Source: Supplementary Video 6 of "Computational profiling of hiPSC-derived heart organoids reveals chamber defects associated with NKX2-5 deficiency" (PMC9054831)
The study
The authors differentiate human induced pluripotent stem cells into three-dimensional heart organoids by timed changes in WNT signalling. Adding retinoic acid (RA+) is meant to steer them towards atrial identity; without it (RA-) the protocol is aimed at ventricular identity. They compare control WTC organoids with lines altered in the cardiac transcription factor gene NKX2-5.

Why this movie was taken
It is one of a set of live recordings of control and altered organoids. This one shows RA+ organoids of the Del33 line (WTC cells with the first exon of NKX2-5 deleted by CRISPR/Cas9), listed as day 15 of differentiation; the main text cites this set of videos for day 30, so the day is slightly unsure. Single greyscale transmitted-light view of several whole organoids; no fluorescent marker is visible. The methods give 50 ms between frames for organoid recordings, which would make 200 frames about 10 s; this is not stated for this file. No scale bar or clock.

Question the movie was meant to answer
Do these organoids show any contractile activity, and if so, which ones, where and how regularly?

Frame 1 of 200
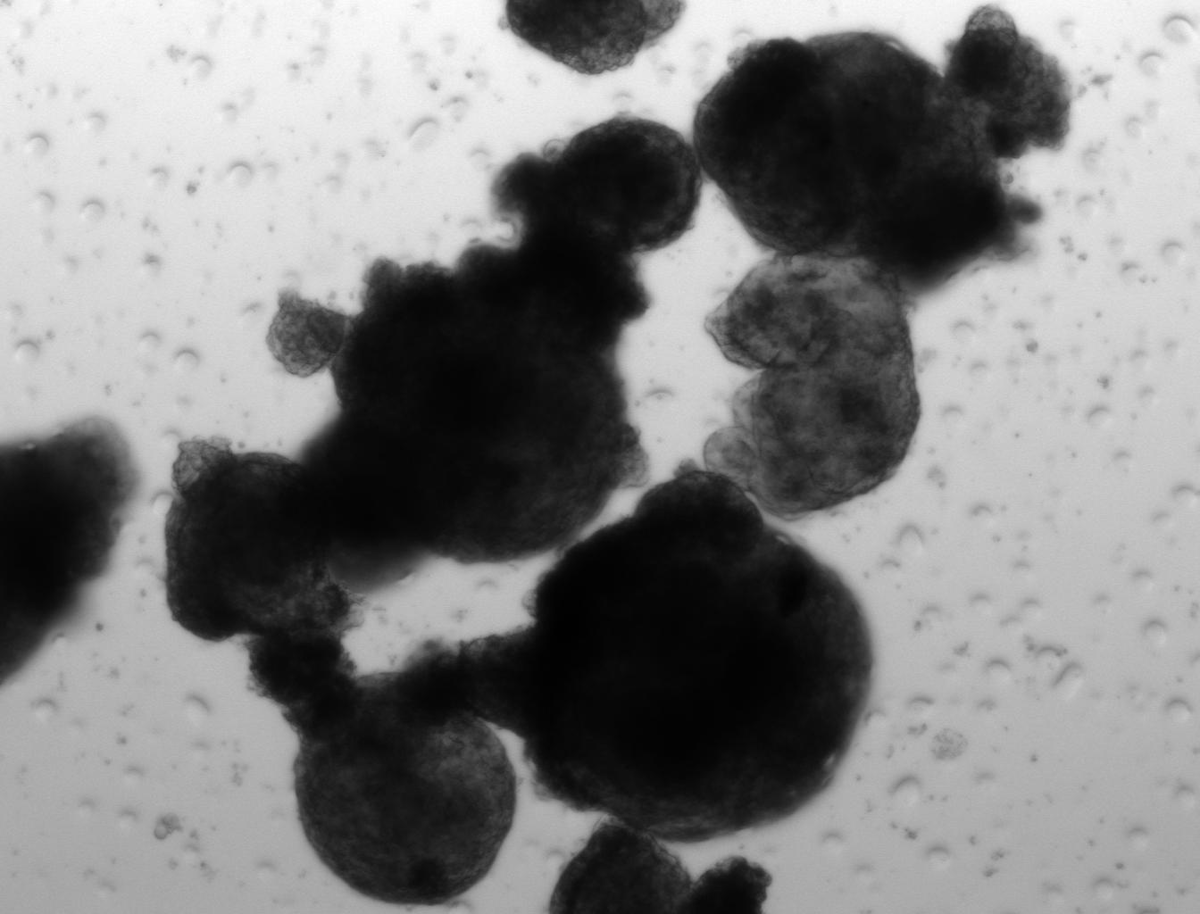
These organoids are clusters of human iPSC-derived cells steered toward heart muscle, with retinoic acid added to favour atrial identity. In working cardiac tissue, cells with pacemaker-like activity fire spontaneously, gap junctions pass the action potential from cell to cell, and calcium entry and release make the sarcomeres shorten, so a coupled organoid twitches as a unit and then relaxes. NKX2-5 helps switch on genes for contraction, conduction and chamber identity, and this line lacks its first exon. In mice, loss of Nkx2-5 stalls heart development around looping, yet the early heart tube still beats, so contraction here is possible but not assured. The recording tests whether it occurs, where, and how regularly.

At this moment the organoids form a mixed population. Most are thick, dense masses that block the transmitted light, several with rough buds, and some joined by necks of tissue, probably from fusion, which could carry excitation or merely pull a passive neighbour. One lobed organoid between two dense ones is much more translucent, with a thin edge and a small clear bleb, suggesting thinner walls around fluid-filled space; wall movement should be easiest to see there. A single frame cannot show whether any tissue is contracting or at rest.

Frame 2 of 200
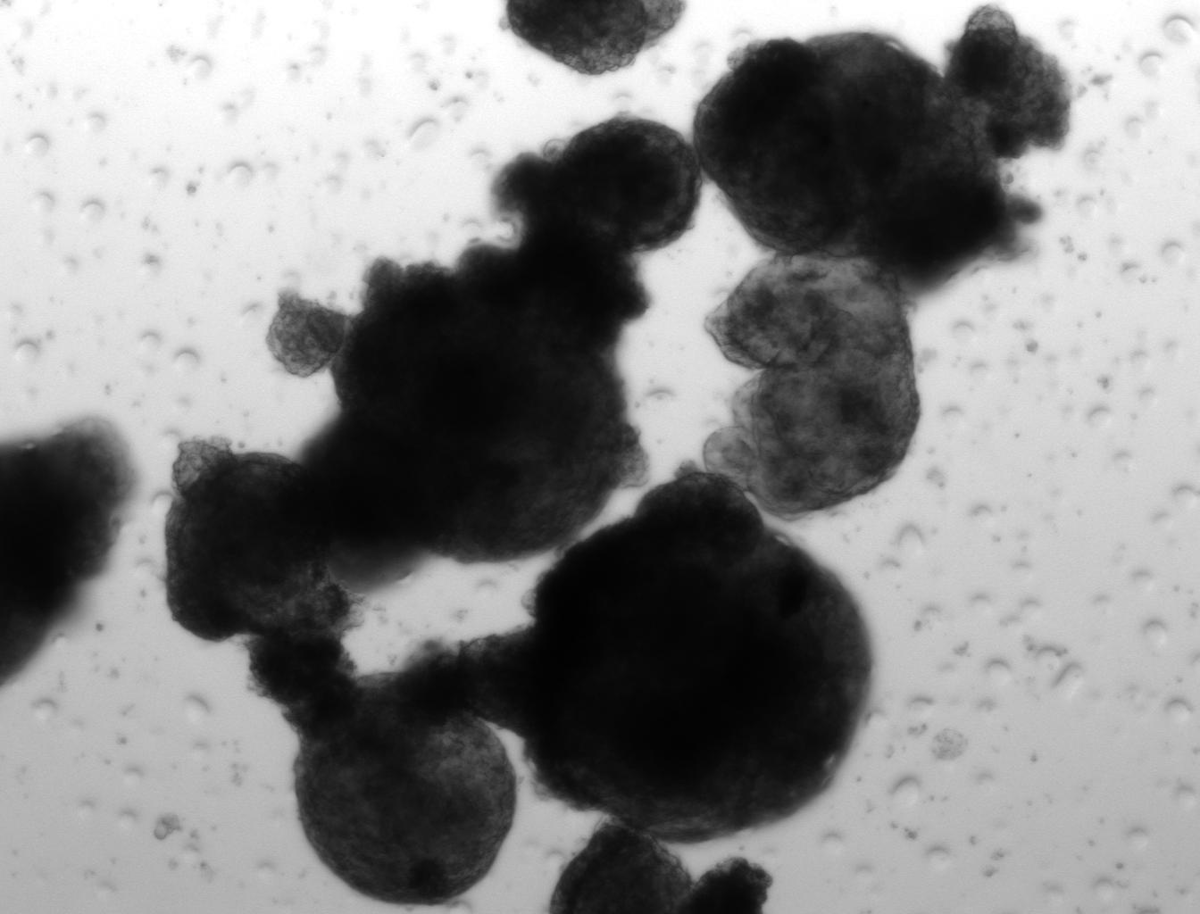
The tissue starts no new contraction over this single step, about 50 ms if the methods' frame interval applies. What little moves looks more like tissue settling: the crest of the largest round organoid sinks slightly, the organoid at the upper margin edges into the field, and the one at the left margin slides a little. Some muscle may therefore already be relaxing from beats that began before the recording, although such small shifts could also be passive. The fused necks and the thin edge and bleb of the translucent organoid keep their shape. The whole field brightens, background included, so this is a lamp or exposure change rather than tissue thinning.

The near-stillness says little about whether this tissue can beat. In other human iPSC-derived heart muscle, a twitch typically takes a few hundred milliseconds and beats are often a second or more apart, so most neighbouring frames would fall between the upstrokes, when calcium is pumped back into stores and the sarcomeres lengthen. What the step does rule out is a large, fast wall movement under way at this instant.

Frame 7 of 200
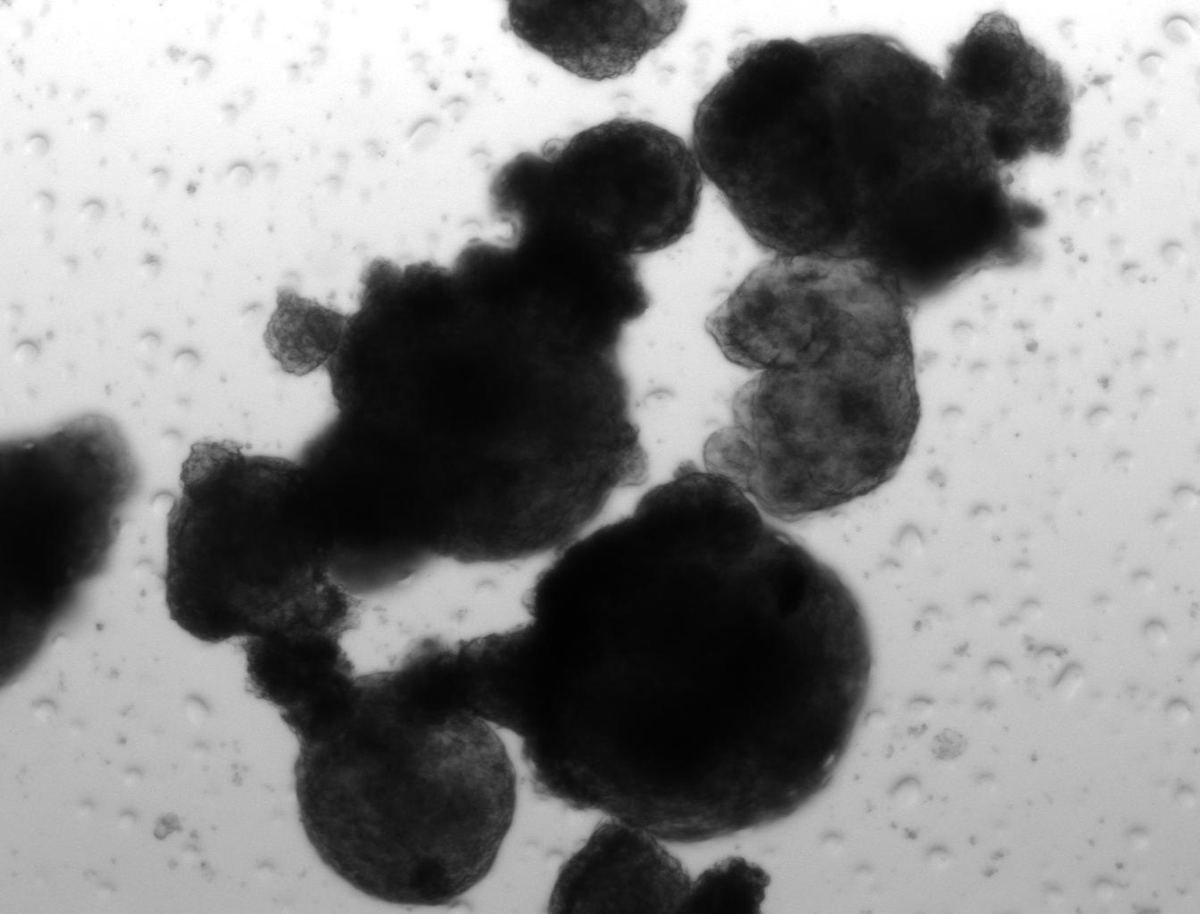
At least three pieces of tissue twitch within these 250 ms (at the methods' interval), and they do not start together. The dense organoid above the translucent one goes first: within two steps its outer bud and lobes are thrown outward and its opposite edge moves outward a little, then about half the displacement is recovered. Muscle that shortens while the outline widens is probably bulging sideways as it contracts along another axis, perhaps the line of sight. One or two steps later the end lobe of the fused mass contracts, its crest and the granular tissue at its opposite corner being pulled toward each other by about 4% of the distance between them. The bud on the other flank of this mass swings outward in the same steps, and the rounded lobe at its upper end dips last.

A fast stroke and slower recovery fit calcium-triggered sarcomere shortening followed by recoil. Debris stays put and the tissues deform in opposing directions, which argues against drift or a current.

Different start times hint at separate pacemakers, but one beat cannot show rhythm. The organoid at the upper margin merely eases into the field. The largest round organoid keeps its shape, and the translucent one is only tugged a little.

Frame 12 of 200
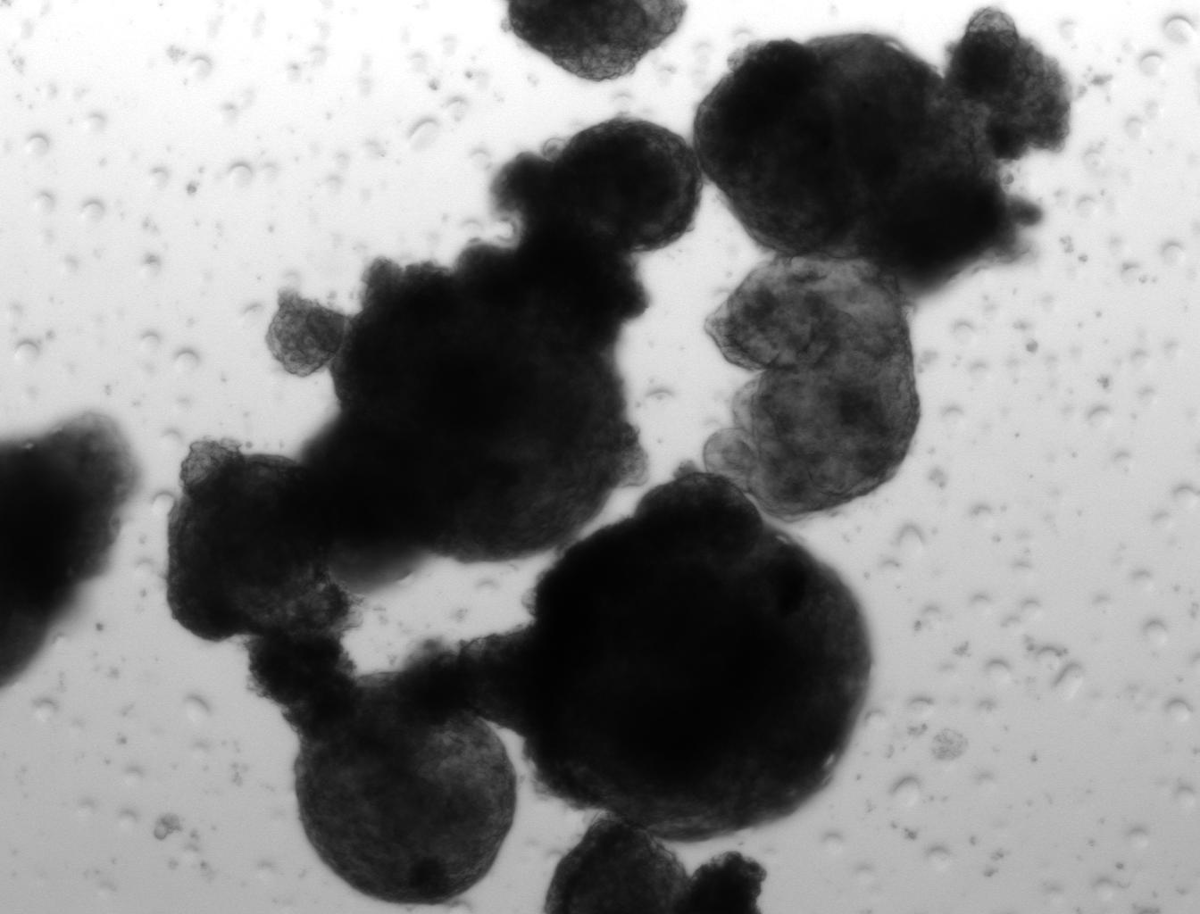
The dense organoid above the translucent one finishes relaxing, while the end lobe of the fused mass holds its contraction. The dense organoid's bud and lobes recoil toward its body and settle by about frame 9, so its twitch lasted roughly a quarter of a second at the methods' interval. Its cells have presumably pumped calcium back into their stores, freeing the cross-bridges. The flank bud also returns inward, and the rounded upper lobe recovers more slowly.

The end lobe behaves differently: its granular corner springs back, but its crest stays drawn in throughout, almost as far as at its peak. Some muscle in or near the crest may stay active longer, perhaps through a longer action potential or slower calcium removal; a crest tipped over and held by surrounding tissue would look similar.

The organoid at the lower margin shifts abruptly about halfway through and stays there, but it lies against the largest organoid, so its cause is unclear. With debris still and neighbouring pieces recovering at different speeds, rocking by medium is a poor explanation. The largest round organoid and the translucent one show no shortening. One cycle cannot show regularity.

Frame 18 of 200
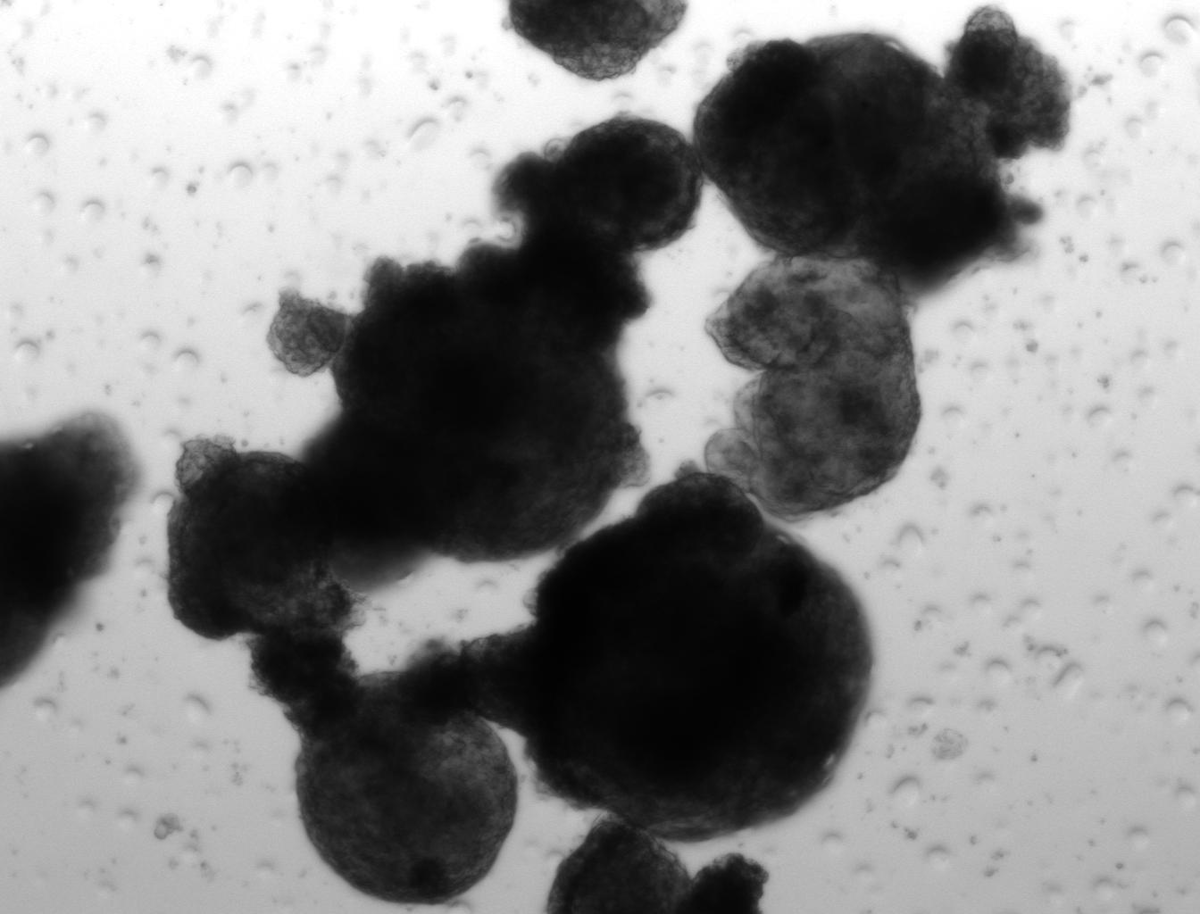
The end lobe of the fused mass now relaxes. After holding its contracted position for about half a second at the methods' interval, its crest is released outward, mostly within two steps around frames 13 to 15, then settles more slowly. A quick release after a plateau fits falling cytosolic calcium, detaching cross-bridges and elastic recoil. Compared with the quarter-second twitch of the dense organoid above the translucent one, this lobe's contraction is long.

The crest tips outward while the granular tissue at the lobe's opposite corner shifts the other way. Such local stretching is hard to get from rocking, so it strengthens the case for contractile muscle in this lobe. By contrast, late in the interval most other organoids, including the flank bud, the largest organoid, the round one on its neck and the translucent one, shift slightly in one shared direction, more like a brief movement of the medium than muscle.

No second inward stroke occurs here, and the dense organoid stays at rest, so rhythm is still unknown. The largest organoid shows no shortening.

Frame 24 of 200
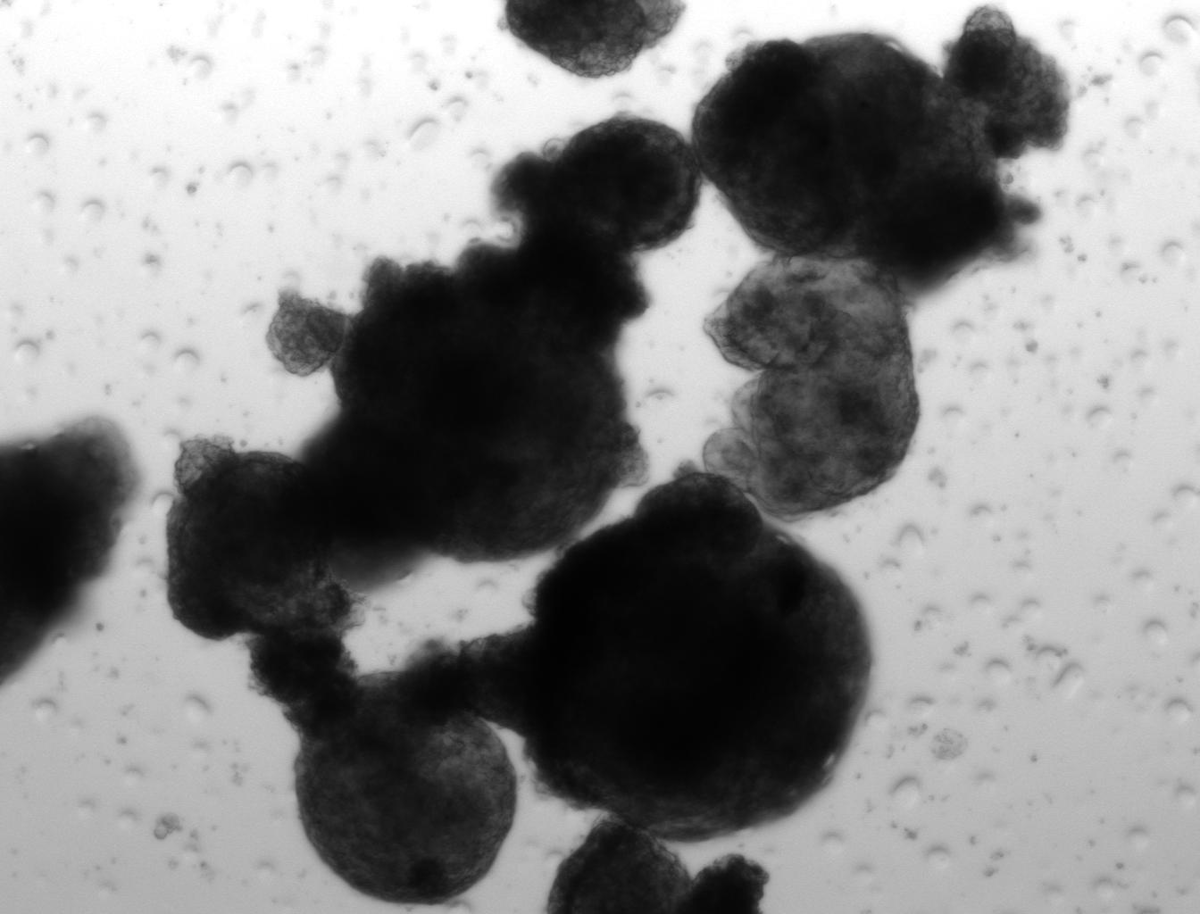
Two organoids at the margins start to beat, while the tissue between them rests. The organoid at the left margin jumps in a single step at frame 23, about 50 ms at the methods' interval, and stays displaced. At the last step the organoid at the upper margin begins to pull back out of the field. Both movements are far faster than anything around them, as expected when calcium release triggers sarcomere shortening; with these organoids cut off by the field edge, most of the shortening tissue may lie out of view.

The other organoids drift. The translucent organoid, the dense one above it, the round organoid on the neck and the flank bud creep slightly the same way while keeping their shapes, undoing the shared shift of a moment ago. Medium movement is the likeliest cause, so the translucent organoid's displacement is not evidence of working muscle in its wall.

The end lobe's crest eases a little further outward and is not pulled in again, compatible with a diastolic pause between spontaneous depolarisations. The largest round organoid shows no shortening.

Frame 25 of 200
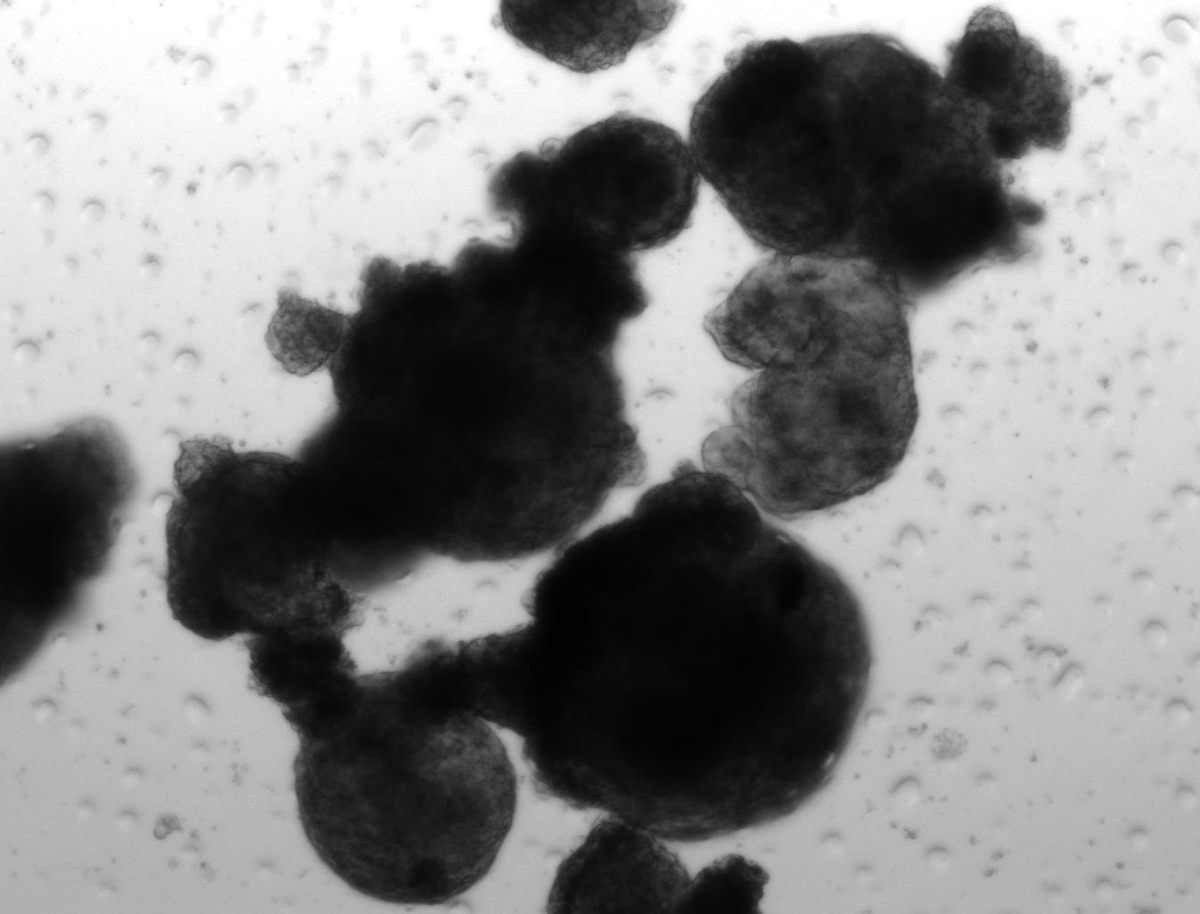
Three tissues are contracting at once. In one step, about 50 ms at the methods' interval, the organoid at the upper margin jerks further out of the field, the largest movement in view, completing the pull that began a step earlier. The dense organoid above the translucent one spreads again, its outer bud moving outward and its opposite edge the other way. This is the same widening as in its first twitch, now repeated about 1.1 s later, so its muscle is probably beating rather than being pushed once. The flank bud of the fused mass also starts to swing outward, as it did in the opening beat.

The translucent organoid keeps its shape and shifts slightly, and the rounded lobe of the fused mass that touches the dense organoid is shoved aside; both are probably pushed by the spreading dense organoid. Debris stays put.

The end lobe's crest and the largest round organoid barely move. The end lobe took part in the opening beat together with the flank bud, so its silence now may mean that the impulse fails to reach it, or that it follows a slower pacemaker. Two beats cannot yet show a steady rhythm.

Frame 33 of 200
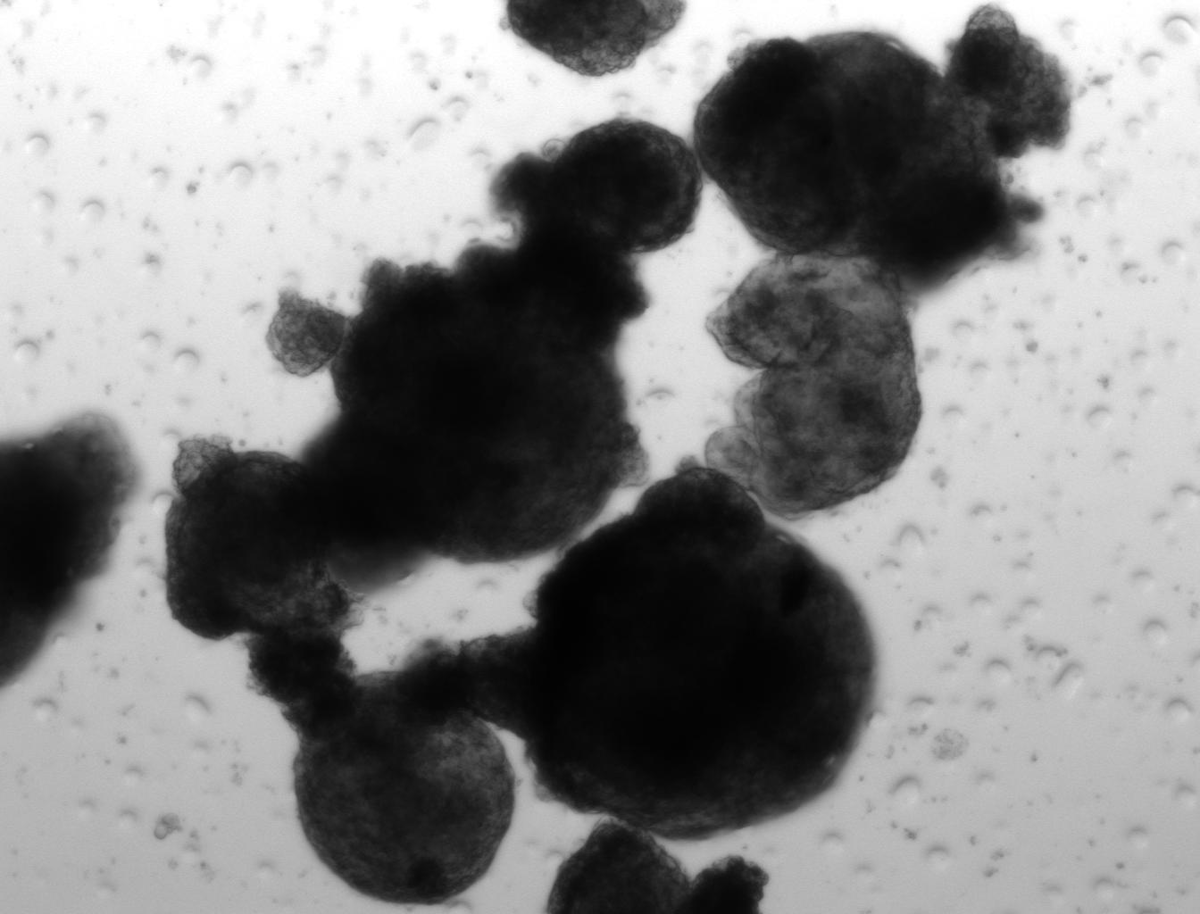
The largest round organoid contracts for the first time clearly in view. Around frame 32, within about two steps, its free outer edge bulges outward by about 4% of its radius and its upper crest rises, while its base draws in and its necked side barely moves. A change of outline this fast and uneven is internal force rather than carriage, probably muscle shortening along another axis. The round organoid on the neck edges the opposite way, and the translucent organoid resting on the crest is lifted without changing shape.

The other beats run their course. The dense organoid above the translucent one reaches full spread at frame 26 and has recoiled by about frame 31, completing a second twitch. The organoid at the upper margin relaxes back into the field more slowly. The flank bud swings out and returns, along with the neighbouring lower edge of the main fused mass, about 1.1 s after its first swing; the rounded upper lobe dips again near frame 31.

The end lobe does not contract with this second beat of the mass it is fused to. The impulse may fail to cross into the lobe, or the lobe may keep a slower rhythm of its own.

